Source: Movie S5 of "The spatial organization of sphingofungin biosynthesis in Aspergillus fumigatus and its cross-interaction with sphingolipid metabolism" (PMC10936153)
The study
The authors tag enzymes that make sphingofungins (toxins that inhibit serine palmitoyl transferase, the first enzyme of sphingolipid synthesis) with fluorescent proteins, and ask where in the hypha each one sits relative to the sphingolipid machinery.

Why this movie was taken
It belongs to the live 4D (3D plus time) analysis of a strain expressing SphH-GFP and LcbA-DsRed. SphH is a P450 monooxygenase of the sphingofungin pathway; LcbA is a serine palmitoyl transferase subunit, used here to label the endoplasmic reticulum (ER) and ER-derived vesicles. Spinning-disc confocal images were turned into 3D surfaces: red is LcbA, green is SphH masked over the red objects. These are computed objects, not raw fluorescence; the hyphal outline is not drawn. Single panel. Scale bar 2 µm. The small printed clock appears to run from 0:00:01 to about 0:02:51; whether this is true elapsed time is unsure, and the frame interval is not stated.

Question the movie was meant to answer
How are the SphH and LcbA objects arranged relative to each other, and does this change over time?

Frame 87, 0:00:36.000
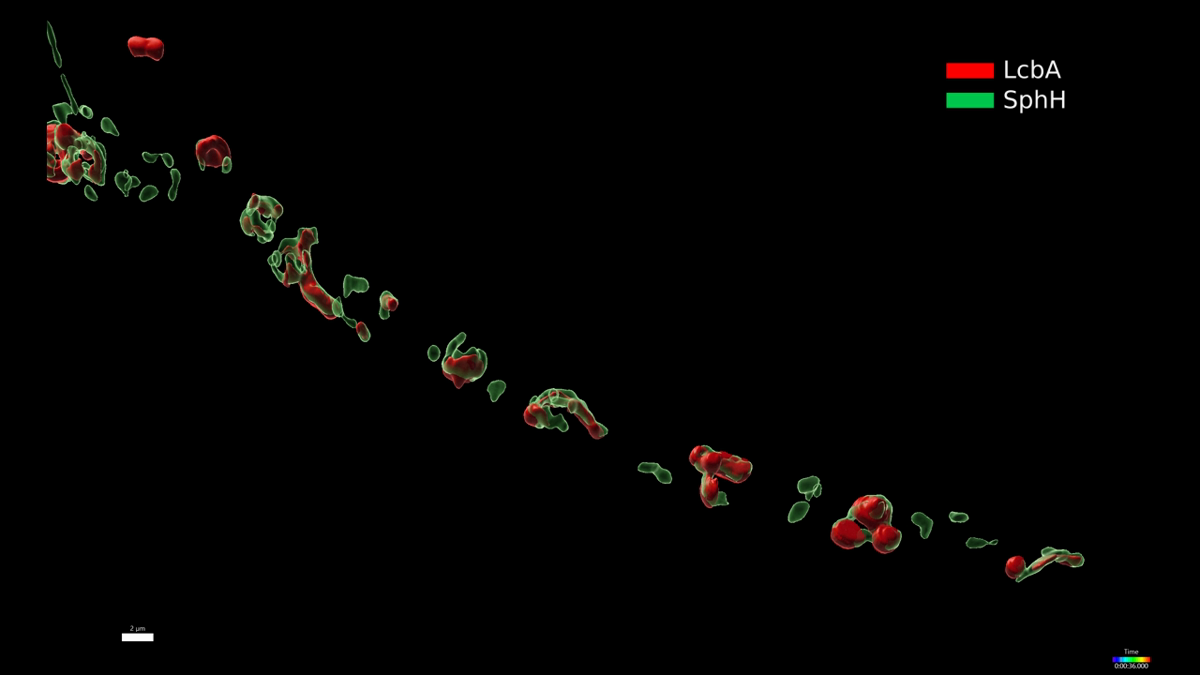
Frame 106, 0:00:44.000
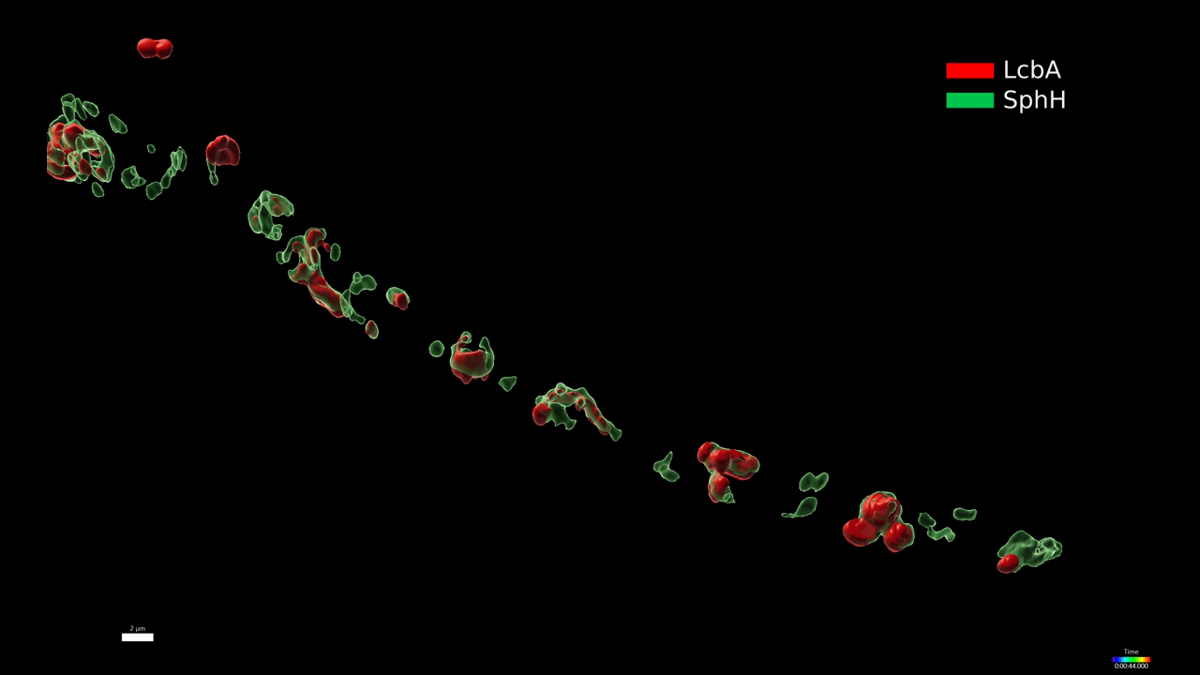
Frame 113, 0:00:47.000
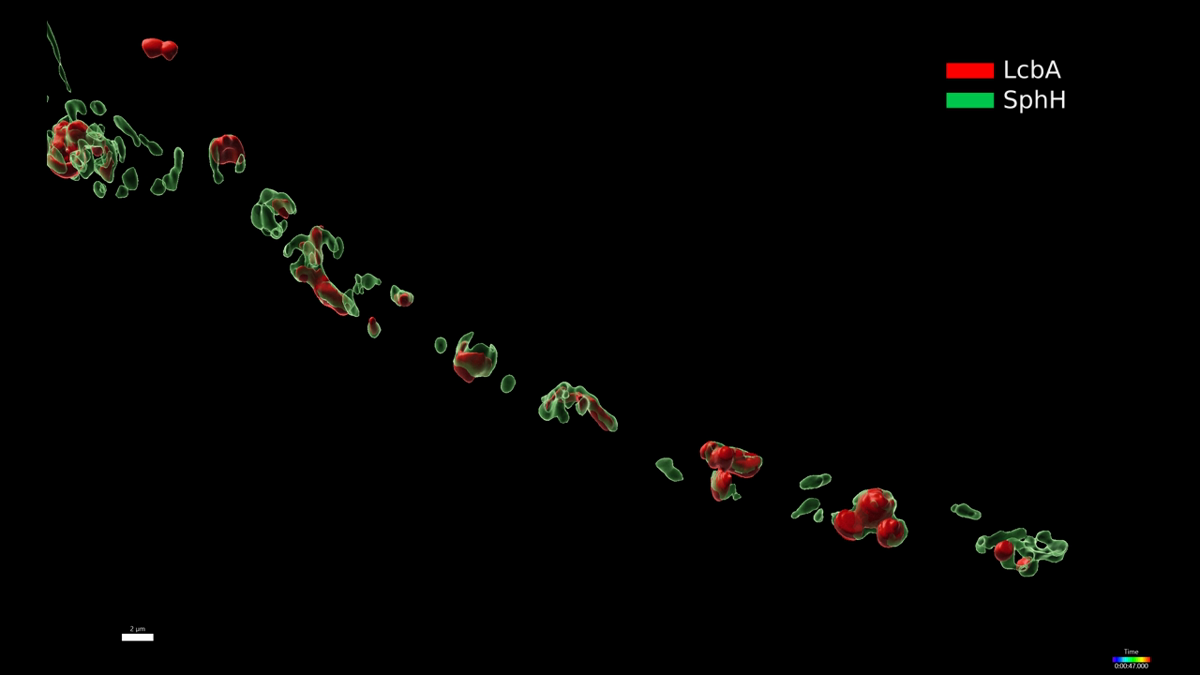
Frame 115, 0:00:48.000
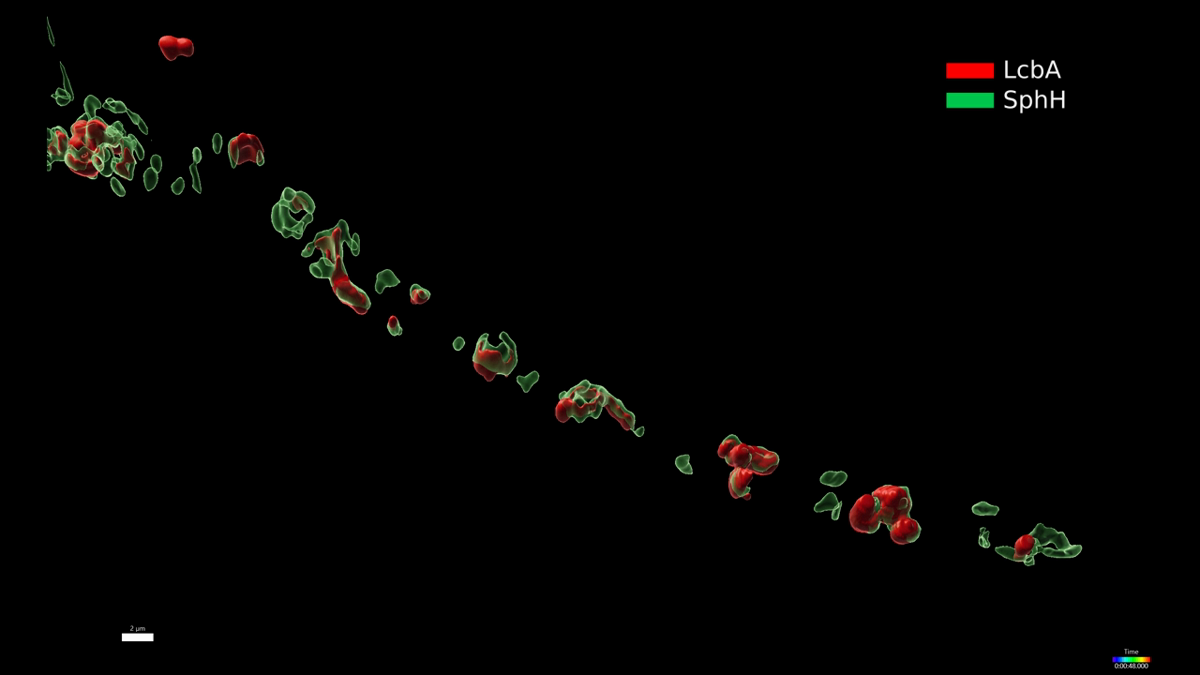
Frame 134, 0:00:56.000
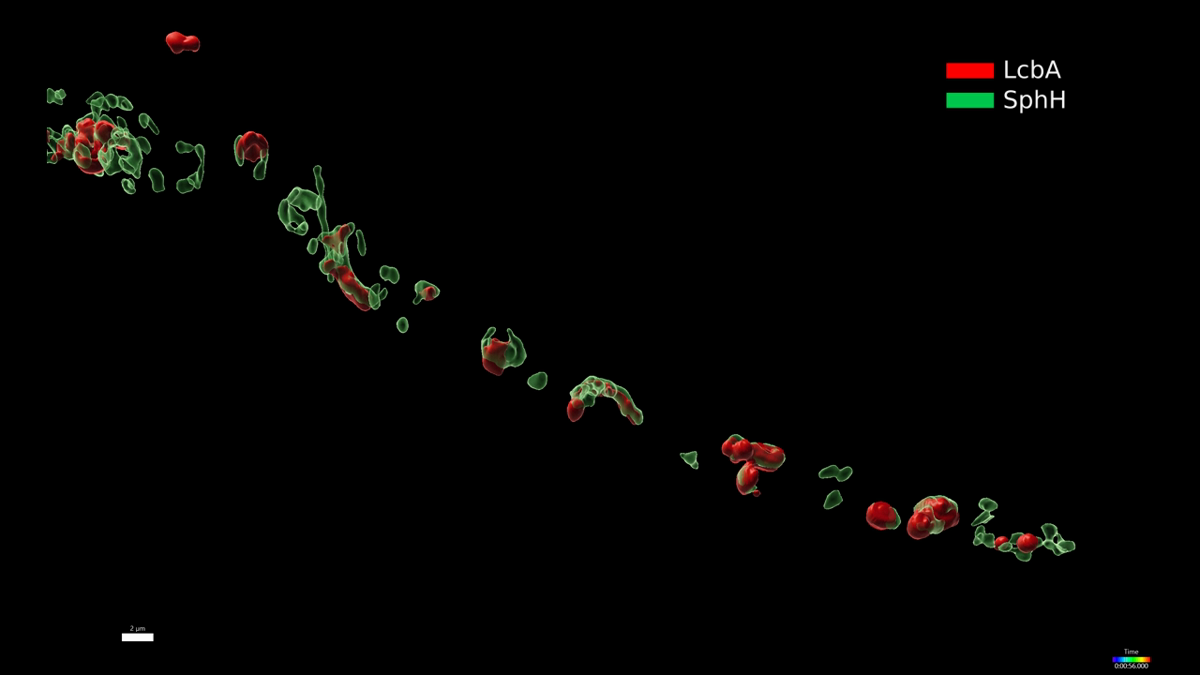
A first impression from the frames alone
Rounded LcbA-only bodies recur and could be vacuole-delivered or tag-clustered ER rather than a normal ER domain. Seen: several LcbA bodies are smooth, compact, nearly spherical and carry little or no visible SphH surface for many views, while SphH-rich membrane is irregular, looped or sheet-like. Established: GFP is quenched by acid whereas DsRed is comparatively acid- and protease-resistant, so ER delivered to a vacuole can look DsRed-only. DsRed is also an obligate tetramer and can cluster membranes when fused to ER proteins. Inference: some of the apparent enzyme segregation could be ER turnover (ER-phagy) or tag-driven membrane stacking. If it is turnover, it would suggest that part of the LcbA pool is being removed in toxin-producing hyphae. The notes consider only ER domains or touching membranes.

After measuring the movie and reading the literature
Some red-only enzyme bodies hide toxin enzyme
Of the round bodies that seemed to hold only the sphingolipid enzyme, one clearly also holds the toxin enzyme beneath an opaque drawn surface, one pair stays free of it above threshold, and whether a vacuole or the red tag is the cause was not tested.

LcbA, a sphingolipid enzyme, and SphH, a toxin enzyme, share ER membranes in this fungus. The first reader saw smooth round LcbA bodies with little SphH and asked whether they are ER sent to a vacuole, where GFP is quenched, or membrane clustered by the DsRed tag. Neither cause can be tested here: there is no vacuole stain, autophagy mutant, monomeric tag or electron microscopy.

The picture is only partly there. An off-axis doublet stays almost free of green, and when its red surface drops out nothing green lies beneath (2 of 2 events). One mid-hypha body loses green only after frame 300, as it shrinks; its neighbour keeps green in most late detections. The lone lobe of the triple body is different. In 3 of 3 large drop-outs of that body (frames 51, 108, 398), green fills half or more of the lost area, and at frame 398 it forms a rounded shell of similar size. There, opaque red had hidden SphH, unless loss of the red surface also changed the mask. Over the whole movie, 17 of 25 drop-outs show at least half green and 8 do not. Both channels fade, which probably favours late red-only remnants.

Raw Movie S1 of the same strain, not shown to be the same hypha, gives SphH-GFP above the local median in 447 of 447 detections of LcbA-bright structures, although these are repeated views of a few bodies and include nuclear envelope. Some are strongly LcbA-rich; none looks quenched. A control field shows no bleed-through spots. This counts against acid quenching (about 10%) but does not exclude it for the doublet. The ring shape does not settle it, since yeast ER whorls in vacuoles are hollow too (PMC4163648).

Tag or overexpression clustering is possible (about 40%). In Figure S3, LcbA-DsRed makes bright compact spots where LcbA-GFP shows nuclear envelope and reticular ER, one field each. Against this, other LcbA-DsRed fields show nuclear-type rings or crescents, SphH-DsRed appears mostly as rings, and the tag swap left correlation similar. Plant work shows that a monomeric tag can also give such bodies (PMC8430881).

The authors already report partial separation, as ER sub-domains and microvesicles. I conclude that LcbA enrichment is real and already in the paper, that 'LcbA-only' is overstated by rendering and fading for most named examples (about 60%), clearly so for one, and that its cause is untested.

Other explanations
Acid-quenched ER in a vacuole lumen: about 10%. For: DsRed tolerates acid better than GFP (established knowledge); doublet has LcbA without SphH above threshold, 2 of 2 drop-outs empty; yeast ER whorls are hollow spheres that enter the vacuole, so a ring shape does not exclude it. Against: raw S1 bodies keep GFP above local median, 447 of 447; triple body holds SphH. S1 is not shown to be the same hypha as S5. Early autophagic bodies or a cytosol-facing GFP are not excluded.

Genuine LcbA-rich ER or endosome subdomain, or microvesicle (authors' reading): about 40%. For: G/R ranges from 0.45 to above 1.7 in S1; the doublet; tag-swap PCC similar. Against: the rendering exaggerates separation; Fig. S3 difference.

Bleed-through making the GFP in bodies: about 5%. No spots in the GFP channel at DsRed bodies in lcbA::DsRed alone (1 field).

Fading, focus drift or threshold loss of green: likely contributes to late red-only views; cannot explain the early doublet unless it lies in another, dimmer hypha (untested).

These overlap, so probabilities need not add to one.

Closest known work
Nearest opened for the observation: the source paper PMC10936153, which already reports separate LcbA and SphH micro-domains.
Nearest opened for tag clustering: PMC8430881 (passages). Same: an overexpressed ER enzyme domain makes dynamic, spherical-ovoid ER bodies. Differs: plant HMGR, and monomeric GFP made them too, so tag oligomerisation is not always needed.
Nearest opened for turnover: PMC4163648 (passages). Same: hollow spherical ER whorls, delivered to the vacuole. Differs: stressed yeast, with electron microscopy.
Not opened (title and abstract opening only): PMC10786393, overproduced ER enzymes or ER-resident proteins suffice for toxisome-shaped structures in Fusarium, the closest in organism and process; PMC5347122, Fusarium ER reorganisation in toxin synthesis; PMC5342341, DsRed tetramers aggregate in mouse; PMC4985598, autophagy dispensable for ER stress in A. niger.
Left as new: only the unproven hint that LcbA looks more compact with DsRed than with GFP, and that the triple body's red-only look hides SphH.

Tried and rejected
My first wording, that red-only bodies are mostly a rendering effect, was too wide: drop-outs contradict red-only status for 1 of 4 named examples and support it for the doublet (2 of 2 empty). 
Against my reading: 8 of 25 drop-outs show under 50% green, including small ones in the terminal region at frames 34 and 269 with 0%; doublet green-free; S1 bodies reach 0.73 and S2 bodies 0.52 of local 90th-percentile GFP, with S2 G/R down to 0.31; other LcbA-DsRed fields show nuclear rings.
Methods rejected: first S1/S2 run printed nothing; second was contaminated by static arrows and text, redone with 289 and 56 overlay detections removed; first S5 region boxes missed the mid bodies, and that mask was more permissive, replaced. Matching S5 to mirrored S1 was inconclusive. Colour masks measure visible rendered area, not volume. S1 and S2 are display-scaled merges.

